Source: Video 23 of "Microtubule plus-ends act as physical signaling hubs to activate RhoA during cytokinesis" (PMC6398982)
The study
The authors film dividing Drosophila melanogaster S2 cells, flattened on concanavalin A-coated glass, by live TIRF microscopy, which shows the part of the cell close to the glass. They ask how microtubules and cytokinesis regulators control where the cortex contracts.

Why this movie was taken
It is a depletion experiment. EB1, a protein that tracks growing microtubule plus-ends, was depleted by RNAi. Cells co-express Tag-RFP-T-α-tubulin (microtubules) and EGFP-Rhotekin (a reporter of active, GTP-bound RhoA). Panels: top left, microtubules (MT, grey); top right, Rhotekin (grey); bottom left, merge (microtubules red, Rhotekin green); bottom right, clock (min:s). Frames every 5 s; the clock runs from 00:00 to 04:55. Whether 00:00 is anaphase onset is not stated. Scale bar 5 µm.

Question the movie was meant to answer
In an EB1-depleted cell, where and when does the active RhoA reporter appear, and how does it relate to the microtubules?

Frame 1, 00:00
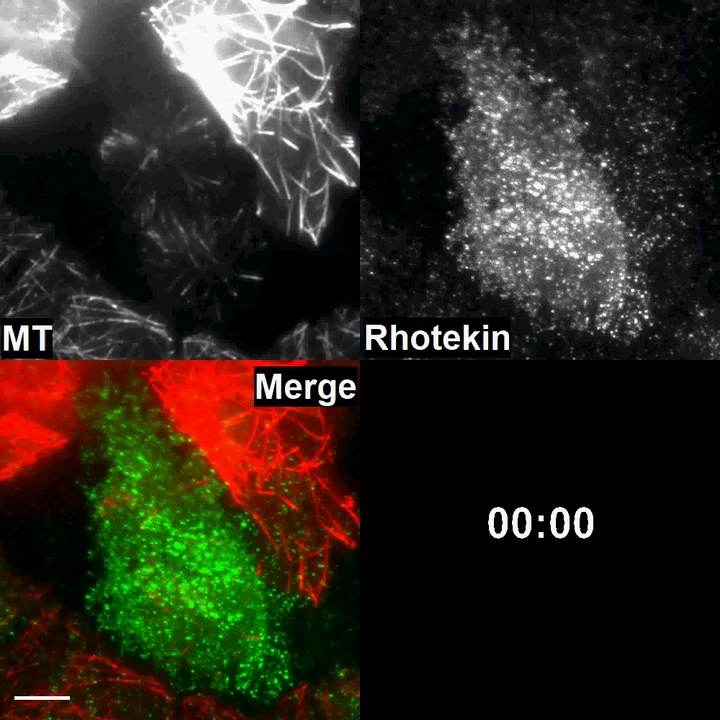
The central S2 cell is dividing, probably around anaphase, and active RhoA is spread widely over its basal cortex without yet forming a narrow equatorial band. One spindle pole sends a clear aster onto the glass-side cortex near the cell's narrow end. Short microtubules also lie in a mid-cell array, and a few scattered ones near the margin of the broad end point outward, so the second pole probably sits there, above the thin TIRF layer. The neighbouring cells instead have the long, dense arrays typical of interphase.

In dividing animal cells, the RhoGEF Ect2 (Pebble in flies), working with centralspindlin, loads RhoA with GTP at the equator. RhoA-GTP then drives formin-based actin assembly and myosin II activation, building the contractile ring. Microtubules help place this signal. EB1 binds growing plus-ends and recruits other proteins there, so depleting it tests whether plus-end recruitment is needed to deliver or focus RhoA activation.

EGFP-Rhotekin, which binds RhoA-GTP, forms many small puncta across the cell, densest over the mid-cell array and about 1.2-fold stronger on the side facing the large neighbour. This could be an early equatorial bias, though uneven contact with the glass could also contribute. The puncta show no obvious enrichment at microtubule tips. Microtubules still reach the cortex, but a single frame cannot show whether they are growing or how completely EB1 was removed.

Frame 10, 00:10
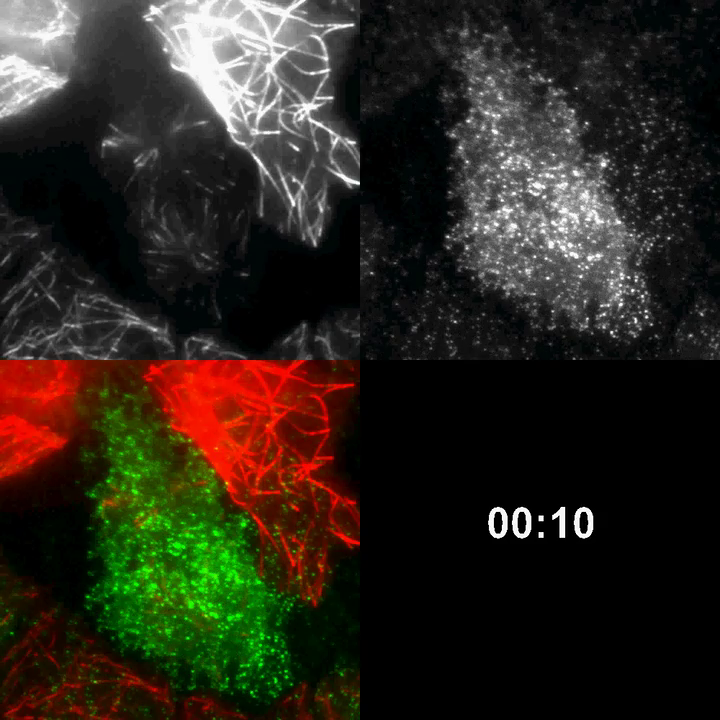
The dividing cell is remodelling its microtubules within seconds, while its active RhoA stays broadly spread with no equatorial band. At the broad end, one microtubule lying toward the cell's side is still distinct at 00:05 but almost gone by 00:10, and a faint one now extends toward the far margin. The aster near the narrow end largely keeps its arrangement. Such turnover probably reflects growth and shrinkage, so the microtubules appear to remain dynamic despite EB1 RNAi, though tips tilting out of the thin TIRF layer would look similar.

The Rhotekin puncta keep the same central bias. Many stay in place, the zone neither narrows nor brightens clearly, and no puncta gather at the ends of the changing microtubules. RhoA activation therefore has not yet visibly followed these microtubule contacts, but ten seconds is too short to tell whether EB1 loss delays focusing or the cell has simply not reached that stage.

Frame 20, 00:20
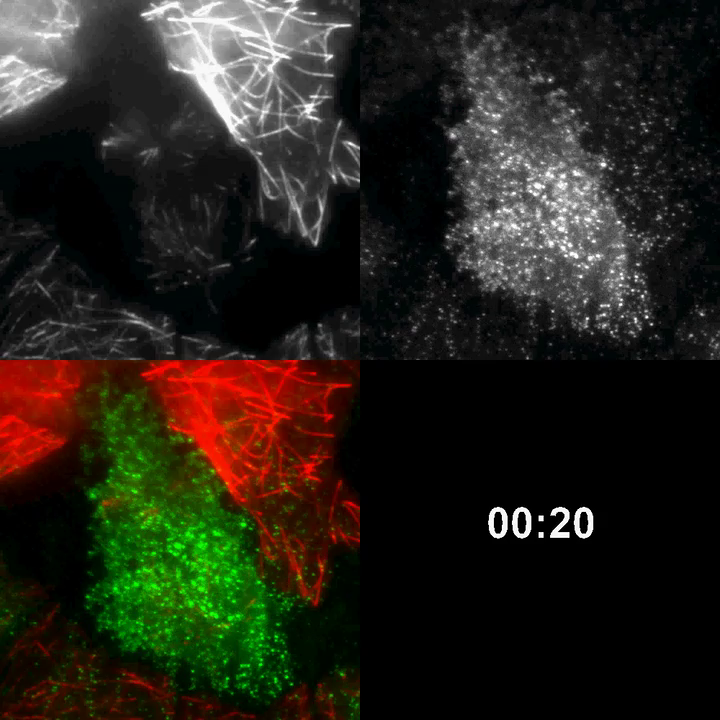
The dividing cell keeps exchanging the microtubules that touch its basal cortex, while active RhoA remains in the same broad central zone. By 00:20 the broad end has several distinct microtubules near its margin, some angled toward the cell's side, where there were only short fragments at 00:10. The whole tubulin channel loses roughly 15% of its brightness in this one frame, so these new filaments stand out against the dimming and are probably growth, or polymer tilting into the TIRF layer, despite EB1 RNAi. For the same reason, the fainter rays of the narrow-end aster cannot be read as disassembly.

The Rhotekin signal does not share the dimming and does not visibly follow the new contacts: the margin the microtubules now reach gains no clear cluster, and the central zone neither narrows nor brightens. The cell outline has not drawn in either, so there is no sign of contraction yet. Microtubule arrival alone has not triggered a detectable local RhoA response within these few seconds.

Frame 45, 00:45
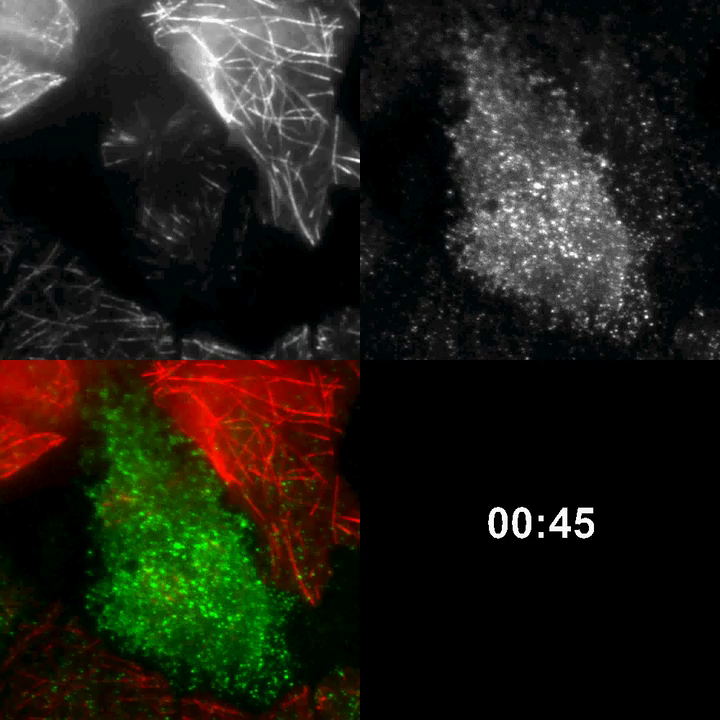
The dividing cell extends long microtubules across its broad end and then loses them again within about 10 s, so polymer there turns over quickly despite EB1 RNAi. Between 00:25 and 00:35 several filaments reach toward the side and far margins; by 00:40 they are mostly gone, leaving the mid-cell array of short microtubules. In the narrow-end aster, the short bright rays nearest the mid-cell array also disappear by 00:40, while rays toward the cell's free side persist. At 00:45 itself nearly the whole tubulin channel dims by about a fifth, interphase neighbours included, while Rhotekin does not, so the further fading in that frame says nothing about the microtubules.

Active RhoA has not followed these changes. Rhotekin puncta stay in the same broad central zone, without lining up at the extending filaments or narrowing into a band, and the cell edge has not furrowed.

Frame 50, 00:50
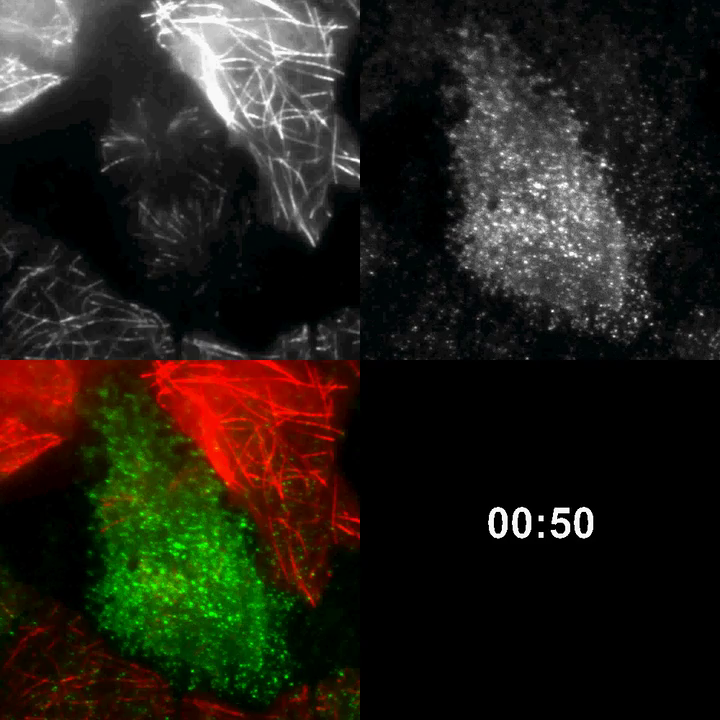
The dividing cell shows little real change over these 5 s. Microtubules look more numerous around the narrow-end aster and across the mid-cell array, but the interphase neighbours recover by a similar amount. This is the tubulin channel returning after its one-frame dimming rather than a burst of growth. The arrangement underneath is the same: rays from the aster toward the cell's free side, a looser group toward the large neighbour, and a fan of separate filaments at mid-cell, with few microtubules left toward the far end.

Active RhoA is equally steady. Rhotekin puncta stay dense in the broad zone over the mid-cell array, without collecting at microtubule tips or narrowing into a band, and the cell edge has not furrowed. The steadiness of both signals means that no rapid RhoA response is being missed here, but it does not separate an early stage from failed focusing.

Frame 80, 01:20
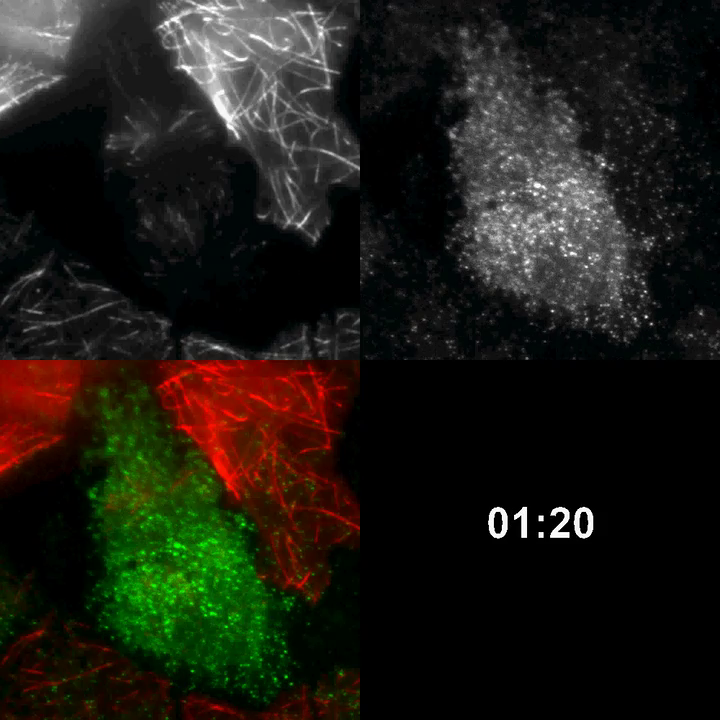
The dividing cell keeps turning over its astral microtubules, but active RhoA still has not condensed into an equatorial band. Over these 30 s the narrow-end aster rearranges: its wide-splayed rays become shorter and more closely grouped, and faint microtubules now run beyond it toward the cell's narrow end. Some polymer therefore probably still reaches distant cortex after EB1 RNAi. The mid-cell fan persists until 01:15. Its fainter look at 01:20 coincides with another one-frame, one-fifth dimming of the tubulin channel that Rhotekin does not share, so it is not evidence of disassembly.

Rhotekin puncta remain dense over the mid-cell array and sparser toward the narrow end, and many stay in the same places while the microtubules around them rearrange. Puncta that outlast the microtubules cannot simply mark growing tips; they may be stable sites on the glass-side cortex. The cell's sides have not drawn in. The RhoA bias thus remains broad and steady, which could mean an early stage or poor focusing without EB1.

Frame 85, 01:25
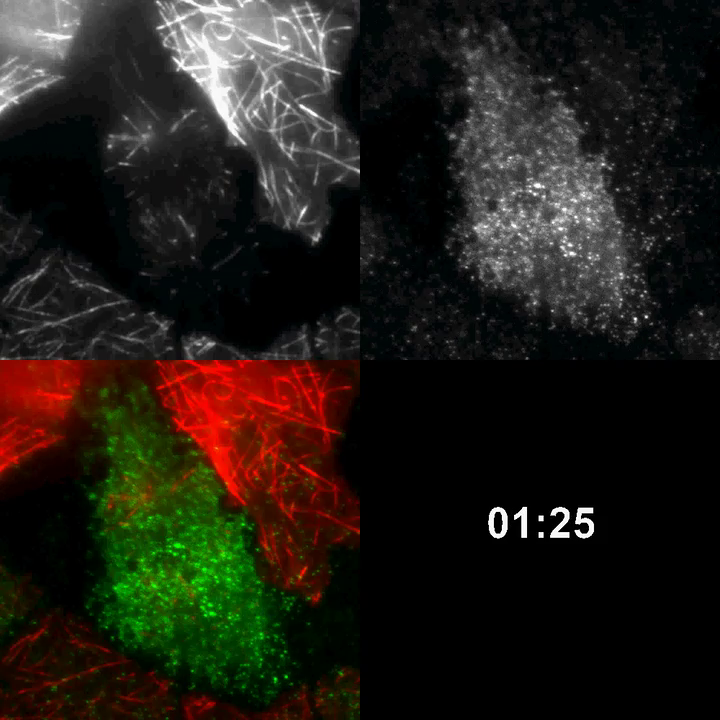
The dividing cell still has microtubules around its narrow-end aster and across mid-cell, and active RhoA has not focused into a band. The fan and the aster's rays are distinct again at 01:25 because the tubulin channel recovers from its brief dimming, as the interphase neighbours also show. One change goes beyond that recovery: at the broad end, a longer microtubule now runs obliquely toward the cell's side, where only faint fragments showed before. It could be new growth despite EB1 RNAi, or existing polymer brought into view.

Rhotekin does not rise with the microtubules; its signal is no stronger around the new filament. The side of the central zone facing the large neighbour is slightly ahead of the opposite side, within the range seen so far, and its puncta do not line up with microtubule tips or form a band. The cell has not furrowed.

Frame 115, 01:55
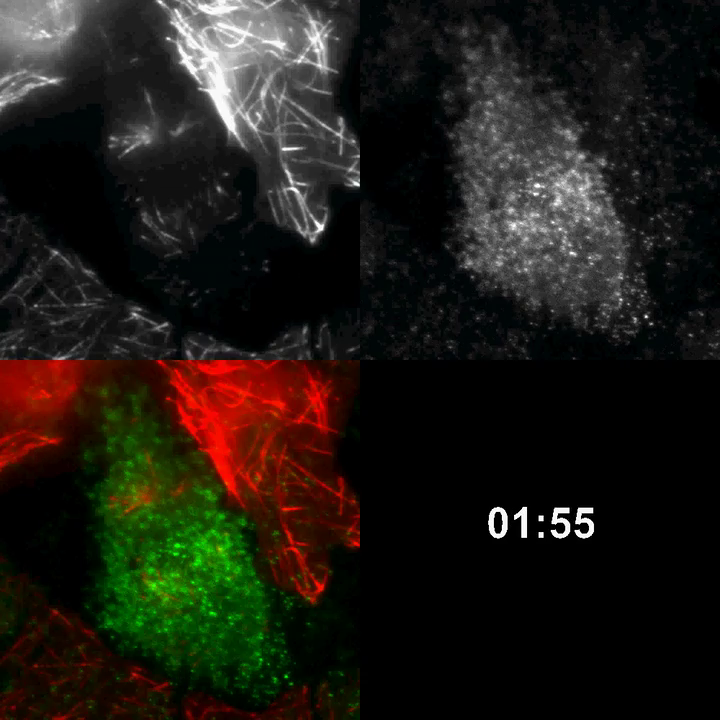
The dividing cell now activates RhoA more strongly on one side of its central zone. From 01:30 Rhotekin concentrates in a patch near the edge facing the large neighbour, reaching about 1.3 times the opposite side at 01:40 to 01:50, against about 1.1 in the minute before. It is softer and more spread by 01:55, when blurrier puncta suggest some focus loss. The opposite side shows no matching rise, so this is not yet a band across the equator, and the cell has not furrowed.

By 01:55 several short microtubules from the mid-cell array lie under or beside this patch. Local delivery of RhoA activators by microtubules could therefore explain it, even with EB1 depleted, but some short microtubules were already there at 01:25 and no puncta clearly track their tips. The long oblique microtubule at the broad end is reduced to fragments, while the narrow-end aster keeps a compact fan with a ray toward the narrow end, and its centre brightens relative to the neighbours, probably as the pole comes nearer the glass.

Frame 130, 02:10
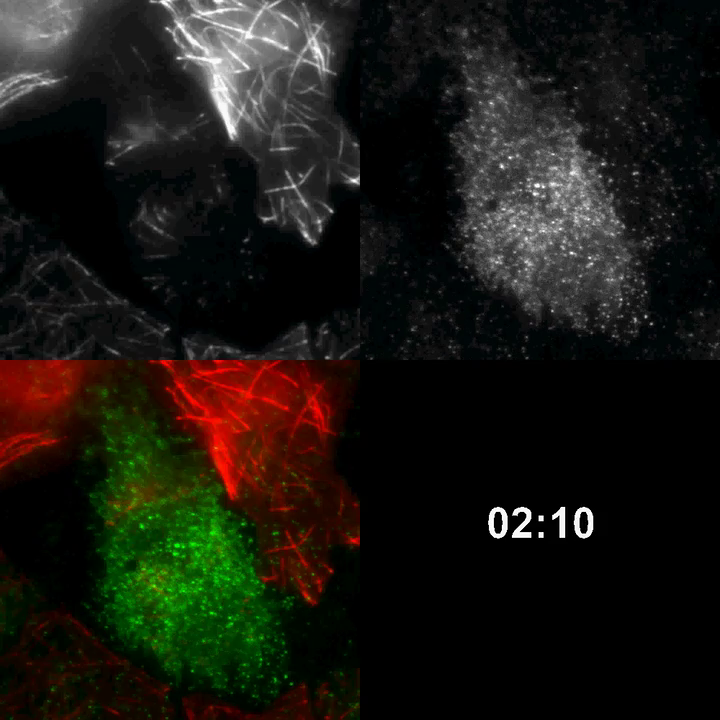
The dividing cell keeps a weaker one-sided RhoA bias while the microtubules near it gradually thin out. Rhotekin stays densest in the central zone and about 1.1 to 1.3 times stronger toward the large neighbour, and its puncta are crisp again from 02:00, supporting focus loss as the cause of the softening at 01:55. The short microtubules beside that patch become less distinct between 01:55 and 02:05, and fainter still at 02:10, when the tubulin channel dims for one frame. Sustained RhoA activity there may therefore not need many visible microtubule contacts, although some may only be hidden.

The narrow-end aster now shows a shallow row of microtubules reaching across the cell toward the large neighbour, probably through turnover or spindle movement. Its ray toward the narrow end is distinct until 02:05; its faintness at 02:10 may be only the dimming. The row lies close to where Rhotekin steps up from the sparser narrow-end cortex to the central zone, but the puncta do not line up along it. No narrow band or clear furrow has formed.

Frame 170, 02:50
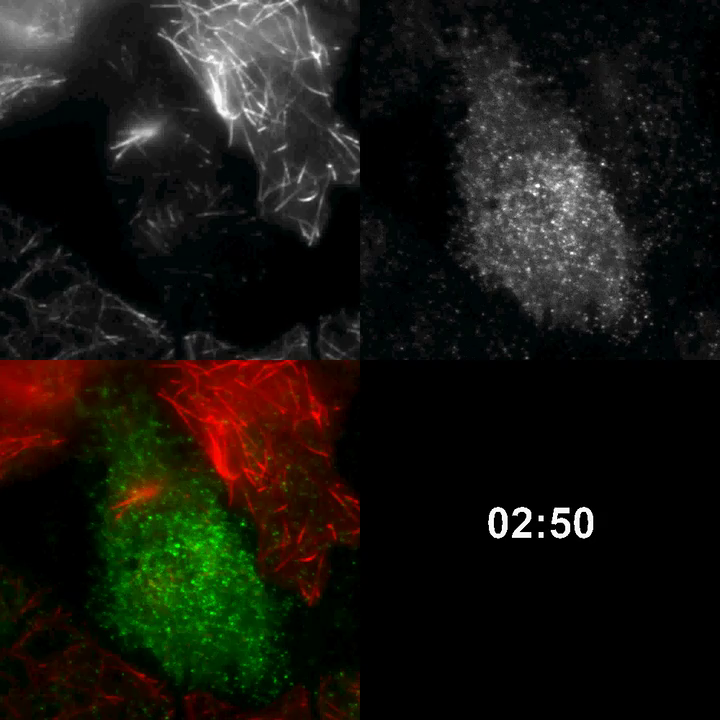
The dividing cell gathers its narrow-end astral microtubules into a compact bundle, while its RhoA bias toward the large neighbour strengthens again. The shallow row seen at 02:10 breaks into fragments on the side facing that neighbour. On the opposite side, rays sharpen by 02:30 and form a bright wedge by 02:50, even though the tubulin channel as a whole dims in that frame. Bundling, regrowth or the aster tilting onto the glass could each explain it. Microtubules evidently remain able to build dense arrays here despite EB1 RNAi.

Rhotekin does not gather at this wedge, which lies at the border between sparse narrow-end and dense central cortex. Dense astral contact therefore does not by itself activate RhoA locally. Instead, after falling to about 1.1 times the opposite side at 02:30, Rhotekin facing the neighbour climbs to nearly 1.4 times by 02:45, at least matching its earlier peak. Short filaments, some reaching toward that edge, appear beneath it from 02:40, so delivery by mid-cell microtubules is possible, but the puncta do not mark their tips. There is still no narrow band or clear furrow.

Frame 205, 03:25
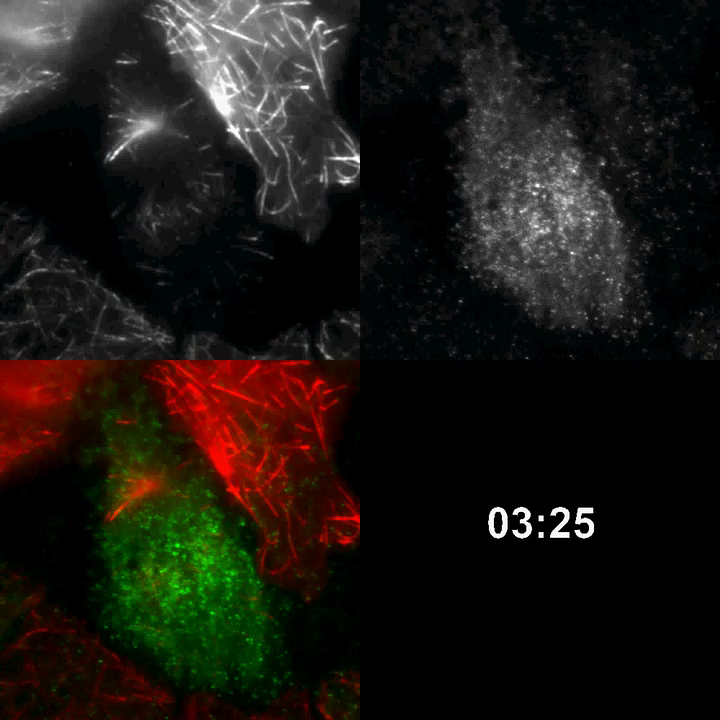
The dividing cell reopens its narrow-end aster and shifts it toward the narrow end, yet active RhoA remains broad. The compact wedge peaks at 02:55, softens by 03:05 to 03:15, then by 03:25 splays into rays pointing to both sides, with a short filament toward the narrow end. The aster's bright centre moves roughly 0.5 to 1 µm away from mid-cell over this interval, which would fit spindle elongation in anaphase, or a tilt of the spindle. Some sharpening is probably optical, since the large neighbour's microtubules also sharpen, but the changed arrangement suggests real growth or movement despite EB1 RNAi.

Separate filaments appear on both flanks of the broad end, well beyond the mid-cell array, as expected if a second, deeper pole sends microtubules there. The mid-cell array itself divides into a cluster on each side, so it probably belongs to the equatorial part of the spindle.

Rhotekin puncta do not visibly cluster at the outlying filaments. The signal stays densest in the central zone, still about 1.3 times stronger toward the neighbour, with no narrow band or furrow.

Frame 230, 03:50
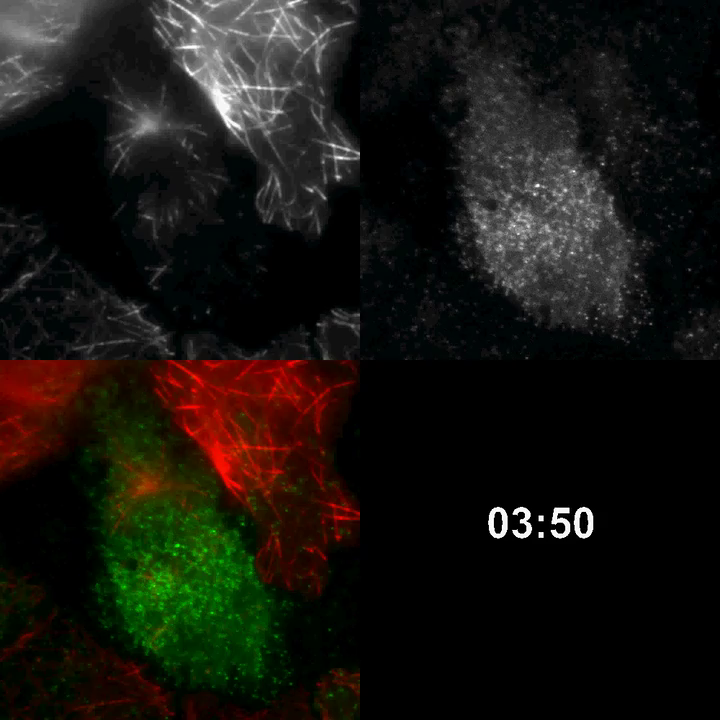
The dividing cell opens its narrow-end aster into an even radial array, and RhoA activity on the two sides of the central zone becomes more equal. The aster's thick ray toward the side away from the large neighbour persists through 03:35, then gives way to many thinner rays in most directions, including a curved one toward that neighbour. Astral microtubules can thus evidently rebuild broad cortical contact with EB1 depleted. The outlying filaments at the broad end look mostly faded at 03:50, but the tubulin channel dims in that frame; one short oblique pair near the edge remains clear.

From about 03:30 Rhotekin on the side away from the neighbour rises, so two patches of similar strength flank a dimmer gap, each over one cluster of the mid-cell array. At 03:50 the far patch is slightly ahead, but this lasts only one frame so far. The overlap fits RhoA activators acting near mid-cell microtubules, while the aster still gains no puncta. The pattern remains broad, about 7 µm along the cell's long axis, with no narrow band or clear furrow.

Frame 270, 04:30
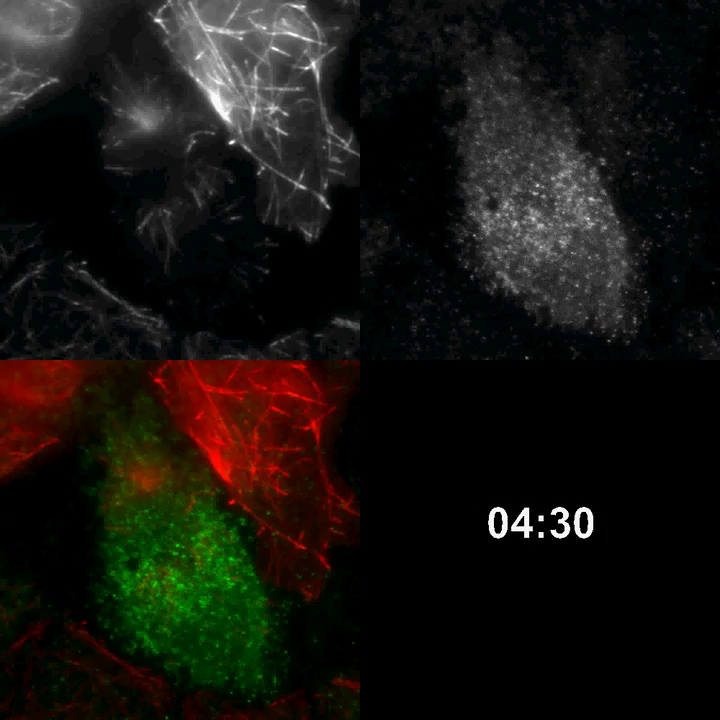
The dividing cell's narrow-end aster loses many of its rays at the basal cortex, while separate microtubules contact the rest of the cell. Its rays are long and sharp until about 04:10 and clearly fewer by 04:15. The aster's centre dims less, by roughly a fifth relative to the large neighbour, and stays about twice as bright as early in the movie. The rays therefore probably shortened or left the TIRF layer while the pole stayed near the glass. The still fainter look at 04:20 and 04:30 is exaggerated by one-frame dimming of the tubulin channel.

Between 04:00 and 04:15 long filaments cross the broad end and others point outward near its margin, the clearest sign yet of a second, deeper pole there. From 04:25 short filaments, including a curved one near the large neighbour, become distinct across that side of mid-cell. Polymer evidently still reaches this cortex despite EB1 RNAi.

Rhotekin remains in the same central zone, with the two sides nearly equal. Some new filaments lie within it, but puncta do not gather at their tips or along the broad-end filaments, and neither a narrow band nor a furrow has formed.

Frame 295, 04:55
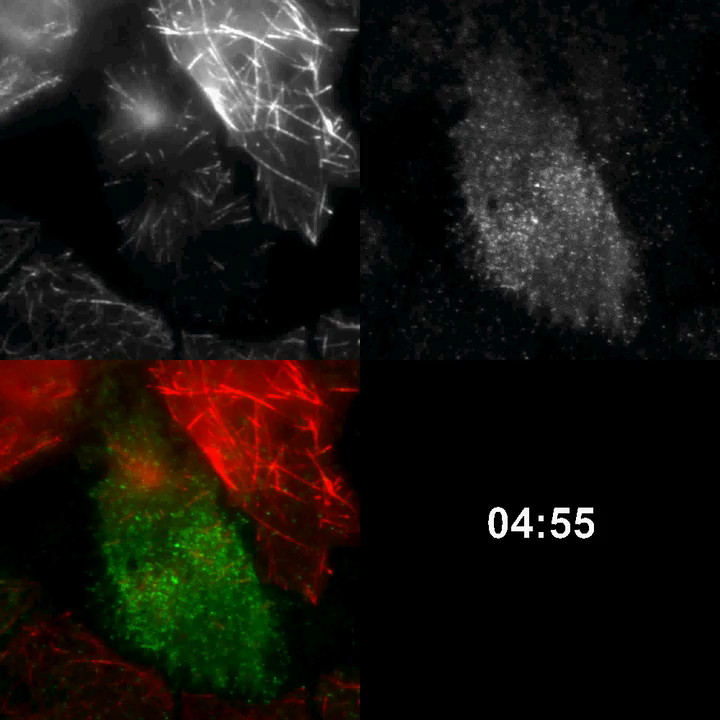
The dividing cell ends the movie with active RhoA in two broad patches over its mid-cell microtubules, a loose oblique belt rather than a ring. Rhotekin looks more even at 04:40, when its puncta are briefly blurred; from 04:45 the patches near the large neighbour and toward the opposite flank are crisp again. Their strength relative to the rest of the cell is similar to that at 03:50, so this is a persisting pattern, not a new burst of activation.

The mid-cell microtubules form a cluster on each side, with a fan of fine filaments reaching into one patch and a denser mesh into the other. The overlap fits microtubules delivering RhoA activators despite EB1 RNAi, perhaps from the central spindle, but puncta still cannot be assigned to individual tips. The narrow-end aster keeps a diffuse centre, now about 1.5 µm farther toward the narrow end than at 02:50, with a few rays and no matching RhoA enrichment. Not all microtubule contacts are equivalent.

No narrow band or clear furrow forms before the movie ends, but the time since anaphase onset is unknown, so the cell may simply have stopped being filmed too early.

